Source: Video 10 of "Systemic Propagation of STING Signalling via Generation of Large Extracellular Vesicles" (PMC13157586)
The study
The authors use a Drosophila tumour model, in which clones of cells in the larval eye-antennal disc express oncogenic RasV12 and lack the polarity gene scribble, to study large extracellular vesicles and the role of the DNA-sensing pathway protein STING.

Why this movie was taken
It is one of a set filming the edge of clones in which different genes are knocked down. Here the clone is RasV12, scrib-/- with RNAi against Sting (line NIG R-1). The eye disc was dissected 7 days after egg laying and filmed live ex vivo by confocal microscopy. GFP (green) marks the clonal cells; wild-type neighbours carry no GFP. Single panel, z-projection. The printed clock runs from 00:00 to 00:30 (hours:minutes) over 31 frames, so about 1 min apart. Scale bar 10 µm.

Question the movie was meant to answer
How, if at all, does the edge of the clone move or change shape over 30 min?

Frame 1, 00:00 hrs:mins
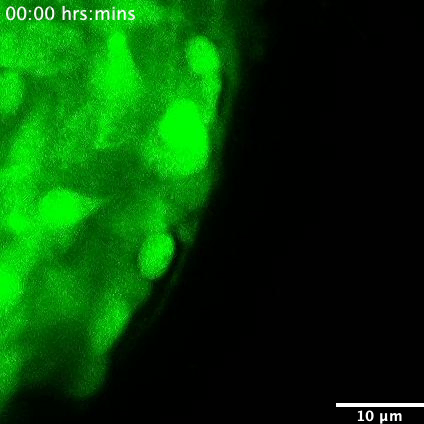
The tissue is a larval eye-antennal disc, an epithelial sac whose cells normally stay ordered because Scribble helps keep apical and basolateral domains separate. In the GFP-marked clone, RasV12 drives growth and survival while loss of scribble removes that polarity control. In other work this pairing activates JNK and produces invasive tumours with mesenchymal-like cells at their front [PMC4514741]. Here Sting is reportedly knocked down as well, though the frame cannot confirm the genotype. The movie asks whether cells at the clone's edge protrude, bleb, shed large vesicles or stay still; without a control alongside, it cannot by itself assign the behaviour to Sting.

At the start, the clone is a crowded, irregular mass with a mostly smooth, gently curved margin. GFP levels differ widely between cells, and rounded, tapered and spindle-like bodies lie at varied angles, consistent with lost epithelial order, although projection overlays cells from different depths. Near the margin sit a very bright body about 5 by 8 µm and smaller ovals, one with a tail running along the edge. These could be cell bodies or, for the smallest, large vesicles; shape alone cannot decide. A faint GFP-positive rim lies outside one oval, so that oval may not be the outermost surface. Just beyond the upper margin a dim, rounded bulge about 2 µm across shows through the haze; it may be a bleb or part of a cell mostly outside the imaged depth. No clearly detached vesicle is visible, and the GFP-negative space could be wild-type tissue or medium.

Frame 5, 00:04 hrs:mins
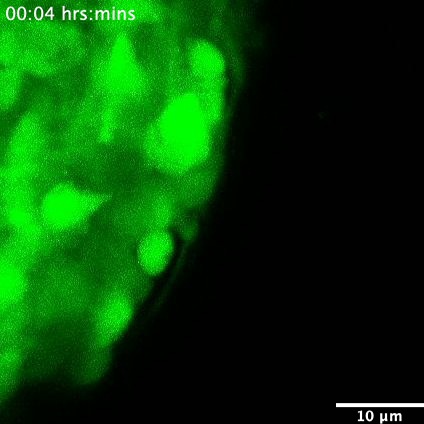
The clone's edge stays cohesive over these four minutes: its cells keep their neighbours, and none advances into the GFP-negative space. Movement is uneven. The lobe at the lower end shifts about 1.5 µm toward the rest of the clone, the margin ovals above it only 0.3 to 0.7 µm, and the uppermost oval goes slightly outward. This could be gentle compaction by actomyosin tension, but slow tilting or settling of the explant would look similar. Beside the uppermost oval's tail, a dark gap under the thin outer layer opens at 00:01–00:02 and narrows by 00:03, so contact with that layer is loose.

Individual cells change little. The tapered cell inside the clone keeps its point, which looks crisper and at most 1 µm longer, too little to call active protrusion. The lowest margin oval becomes broader and rounder, through real rounding or a change in depth. A small GFP-positive body between the dark gap and the margin shows a dark centre at 00:01, then looks more solid, and stays within the outline. The dim bulge beyond the upper margin broadens but stays in place, with no neck forming.

A very faint speck appears at 00:03, already more than 10 µm outside, and a similar one lies about 5 µm away a minute later. If one object, it is drifting in fluid; no cell is seen releasing it.

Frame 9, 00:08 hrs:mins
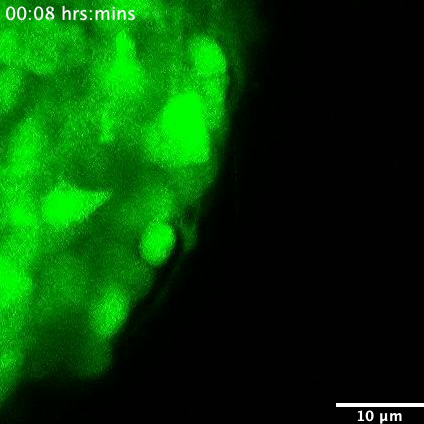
The clone's margin cells keep reshaping inside a cohesive edge, with no advance into the GFP-negative space. The brightest margin cell changes most: over successive minutes its rounded lower end draws in by about 0.5 µm and becomes a flat base with a sharp corner. Cortical tension or pressure from neighbours could do this, as could a change in which depths the projection captures. The margin oval below it moves steadily about 1 µm along the edge while interior cells shift less, about 0.2 to 0.5 µm, which fits local compaction but does not exclude tissue tilt.

The small marginal body is clearly hollow again: by 00:06 a GFP-positive rim surrounds a GFP-poor centre, about 2 µm across overall. The rim then becomes less regular and keeps a short tail below. It could be a vacuole, a thin cytoplasmic fold around a gap, or a vesicle-like compartment. It stays within the outline, so this is not shedding.

Beyond the edge, the dim bulge at the upper margin persists without detaching, and the drifting speck is last seen at 00:05. At 00:08 a very faint, thin strand, at least 5 µm long, comes into view a few micrometres outside the margin and roughly along it. It may be a fine cell process or a matrix fibre, and its origin is not visible.

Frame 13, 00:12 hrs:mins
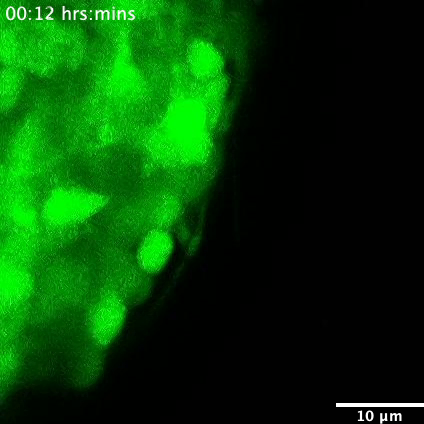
The clone still holds a cohesive edge, but some margin cells are drawing in slightly beneath a thin GFP-positive outer layer. The uppermost oval shortens into a rounder body and a narrow dark gap widens outside it, as it did briefly at 00:01. Cell contraction or loosened contact with that layer could open such gaps, though a change in projected depth could too. The brightest cell now draws in its top by about 0.5 to 1 µm while its base stays flat, so it becomes blockier.

The hollow body no longer has a regular closed rim. By 00:12 it looks like a dark space bounded by fine strands, the outer one running along the margin to a small bead. This weakens the vesicle reading and favours a thin cytoplasmic fold around a gap. The bead stays within the outline, so nothing is shed.

The lower margin ovals and the lobe shift about 1 µm back the way they came, undoing part of their earlier movement. Interior cells do not all follow. A reversal shared along the lower margin suggests gentle tilting or rocking of the tissue rather than steady compaction.

Outside, the dim bulge at the upper margin flattens into the haze after about 00:09 without leaving a free body. The faint strand persists, and its visible far end lies about 3 µm farther along.

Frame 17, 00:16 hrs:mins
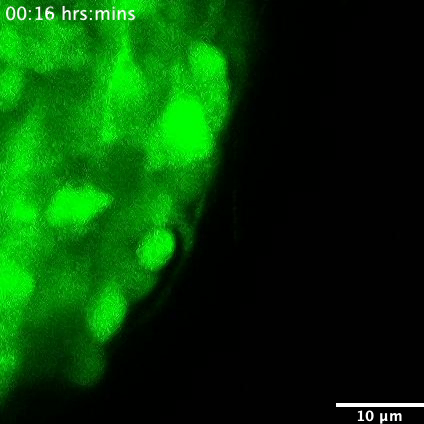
The clone's margin cells keep changing shape in both directions while the edge holds its place, so the drawing-in seen earlier is not a steady retraction. By 00:14 the gap outside the uppermost oval has closed, and that cell bulges outward by about 0.5 µm to fill the space. Over the same two minutes the brightest cell loses its blocky corners and becomes egg-shaped. Fluctuating cortical tension and neighbour contact could do this, though tilt through the imaged depth remains possible.

The oval farther along the edge rounds slightly inside a dark crescent. The bead beside it is still distinct at 00:15 but blurs into the thin outer strand by 00:16, again favouring a cytoplasmic fold over a vesicle.

The body of the tapered interior cell shifts about 0.7 µm toward the margin, continuing a slow movement that has totalled about 1.5 µm since 00:00, while the margin at that level does not move outward. Deeper in, an isolated spot becomes joined by a thin streak to the spindle-like cell above it, probably as one process comes into the imaged depth; its end does not advance.

No vesicle is released outside. The faint strand beyond the margin remains and sways by about 0.7 µm at 00:14, as a thin, flexible process or fibre would.

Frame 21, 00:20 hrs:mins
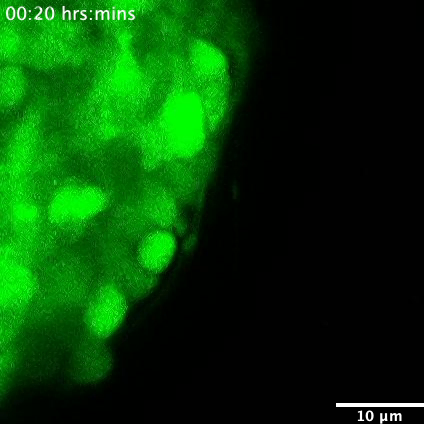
The clone edge stays cohesive, with its cells fluctuating in shape rather than migrating. The tapered interior cell holds its rear but blunts its point, which draws back about 0.5 µm by 00:19. This argues against a growing protrusion and fits cortical rounding, or the tip leaving the imaged depth. The brightest margin cell narrows and becomes blocky again. The faint lobe below the margin ovals spreads outward by 0.5 to 1 µm while the ovals barely move, so one steady tissue drift cannot explain everything.

In the gap beside the upper of the two lower ovals, the blurred strand resolves into a bead again by 00:18 and two small bodies, each about 1–1.5 µm, by 00:19. These could be blebs or large vesicles beneath the outer layer, so the fold reading is less secure, but strands cut at changing depths could also look this way. No pinching-off is visible.

The thin strand outside the margin, in view since 00:08, grows brighter through 00:19. At 00:20 a compact spot, about 1 µm long, stands out toward its upper end while the rest of the strand fades but stays traceable. This could be material gathering on the strand, or a particle carried along it. It stays alongside the margin, so it is not evidence of shedding.

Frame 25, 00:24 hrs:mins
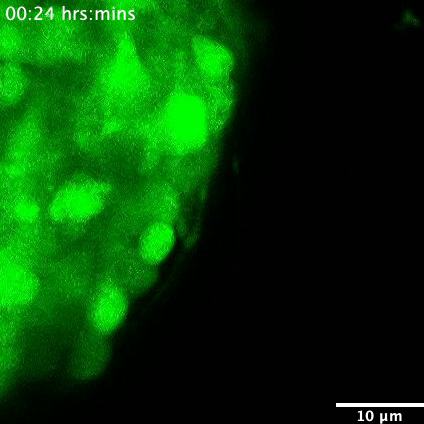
The clone's edge stays cohesive, but brighter GFP-positive material now appears free in the space beyond it. An irregular body roughly 2 µm across shows up at 00:23, already about 8 µm outside, and by 00:24 a similar body lies about 9 µm farther away. If they are the same object, that is too fast for cell crawling and fits free drift in fluid. It could be a large vesicle or cell fragment, but no release is seen, so its source is unknown.

The spot nearer the edge slides steadily about 3 µm along the margin, roughly 0.8 µm per minute, following the line of the faint strand and ending slightly closer to the clone. A bead carried along a thin process would do this, as would a particle held on a fibre that is itself sliding.

Within the clone, the uppermost margin cell becomes angular and shifts outward about 0.5 µm, while the brightest cell shortens again. The tapered interior cell regains a small point, so its earlier blunting was not lasting. The two small marginal bodies stay faint and, at 00:22, join strands looping around the gap, favouring a folded layer over free vesicles.

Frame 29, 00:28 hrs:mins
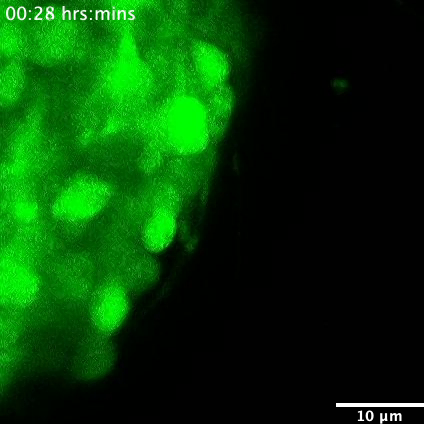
The margin cells keep rearranging within a cohesive edge. The upper of the two lower ovals slides steadily about 1.5 µm along the margin toward the brightest cell, while the oval below it barely moves. Such local displacement is hard to explain by whole-explant drift and suggests slippage between loosely ordered neighbours, or pushing by the faint cell between the ovals, though uneven tilting remains possible. The brightest cell rounds its corners again. The uppermost cell draws back inward about 0.3 µm, only part of its earlier outward shift, and slips about 0.6 µm along the margin toward the brightest cell. Beneath the brightest cell, a faint tongue becomes a distinct rounded body about 2 µm wide. This could be a process or a deeper cell entering the projection; it stays inside the clone.

Outside, a GFP-positive body is absent at 00:25–00:26, reappears at 00:27 and by 00:28 lies about 7 µm farther along, roughly parallel to the edge. If it is one object, such wandering supports passive drift in fluid rather than outward ejection. The marginal bead stays in place and the spot on the strand has stopped sliding, while the very faint strand can now be followed for about 13 µm below it. No shedding is visible.

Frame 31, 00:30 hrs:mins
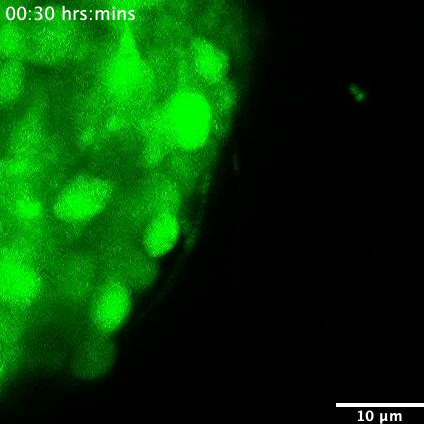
The clone ends the movie with its edge still cohesive, its cells jostling locally rather than invading. The brightest cell shifts about 0.6 µm along the margin toward the uppermost cell, while the upper of the two lower ovals slips back about 0.4 µm, partly undoing its earlier slide. These opposite movements fit fluctuating tension between loosely ordered neighbours better than rigid drift, though tilt remains possible. The rounded body beneath the brightest cell now merges into a tongue running up beside it, favouring a process over a separate cell.

The marginal bead blurs into a thin, faint GFP-positive strand outside the dark gap, again supporting a folded layer over a free vesicle.

Outside, a GFP-positive body appears about 7 µm away along the edge at 00:29, then near its former place at 00:30, now two-lobed. If one object, this back-and-forth implies passive movement and tumbling. Over 30 minutes no release is seen, and without a control this relative stability cannot be attributed to Sting loss.

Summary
The clone behaves as a cohesive but loosely ordered tumour epithelium. Its GFP-marked cells, reported to carry RasV12 and lack Scribble, lie at mixed angles, consistent with lost polarity, yet keep their neighbours for 30 minutes. From 00:00 to 00:08 the lower margin cells move along the edge by about 0.6 µm (lowest oval) to 2 µm (lobe), return part of the way by 00:12, and later move again. The brightest margin cell alternates between blocky and egg-like shapes, ending about 2 µm shorter. The uppermost margin cell bulges and draws back, while the upper of the two lower ovals slides about 1.5 µm between 00:24 and 00:28 and then partly returns. Several interior cells, including the tapered one, shift slowly toward the margin, up to about 2 µm in all. Fluctuating cortical tension probably drives some of this, although tissue tilt also contributes plausibly. Strands around a marginal gap suggest a folded thin layer. Outside, a dim bulge at the upper margin flattens away by about 00:10, a thin strand is visible from 00:08, and GFP-positive bodies drift past at 00:03–00:05 and from 00:23. No cell is seen releasing them.

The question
The edge changes shape modestly without invading. Between 00:00 and 00:30 the upper margin moves outward by roughly 0.5 to 1 µm, while the margin beside the lower ovals moves inward by roughly 1 µm and the lobe shifts about 2 µm toward the rest of the clone. Frames 00:00, 00:08 and 00:30 show these net changes; 00:12, 00:16 and 00:24 show the fluctuations between them. No sustained protrusion from the margin, clear bleb growth or pinching-off appears. The movie answers the descriptive question partly: shape change is clear, but active movement cannot be separated from drift, tilt or changing depth. It cannot by itself show what Sting knockdown does. In the companion film of a tumour without knockdown (Video 9), looped GFP-positive strands and small knobs make the margin rougher, but that edge does not advance either and bodies drift past it too. The film of a second Sting line (Video 11) shows a long thin process late on. With one film per genotype, these differences are only suggestive.

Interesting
First, interior cells well inside the clone shift about 2 µm toward the margin over 30 minutes, fairly steadily, yet the margin at their level stays put or recedes slightly. This could be compaction toward the edge, or a rounded explant slowly rolling. I am fairly sure of the movement, but not of its cause. Full z-stacks with fiducial beads, myosin imaging and laser cuts would test it.

Second, a very faint strand runs outside the margin from 00:08 to the end, its visible far end reaching some 7 µm farther by 00:30. It sways slightly, and a spot appears on it at 00:20, slides about 3 µm along it by 00:24 and then stops. A fine cell process carrying a bead would fit, as would a particle on a matrix fibre. Confidence is moderate that the strand is real and low for its identity. Membrane, actin and Collagen IV labels would help.

Third, the tapered interior cell becomes oval by 00:30, while its leading end stays close to where it was from 00:06 and its rear draws in. It may be rounding up, or part of it may have left the imaged depth; confidence is moderate for the shape change only. Sparse membrane and actin labelling in 3D would distinguish these.

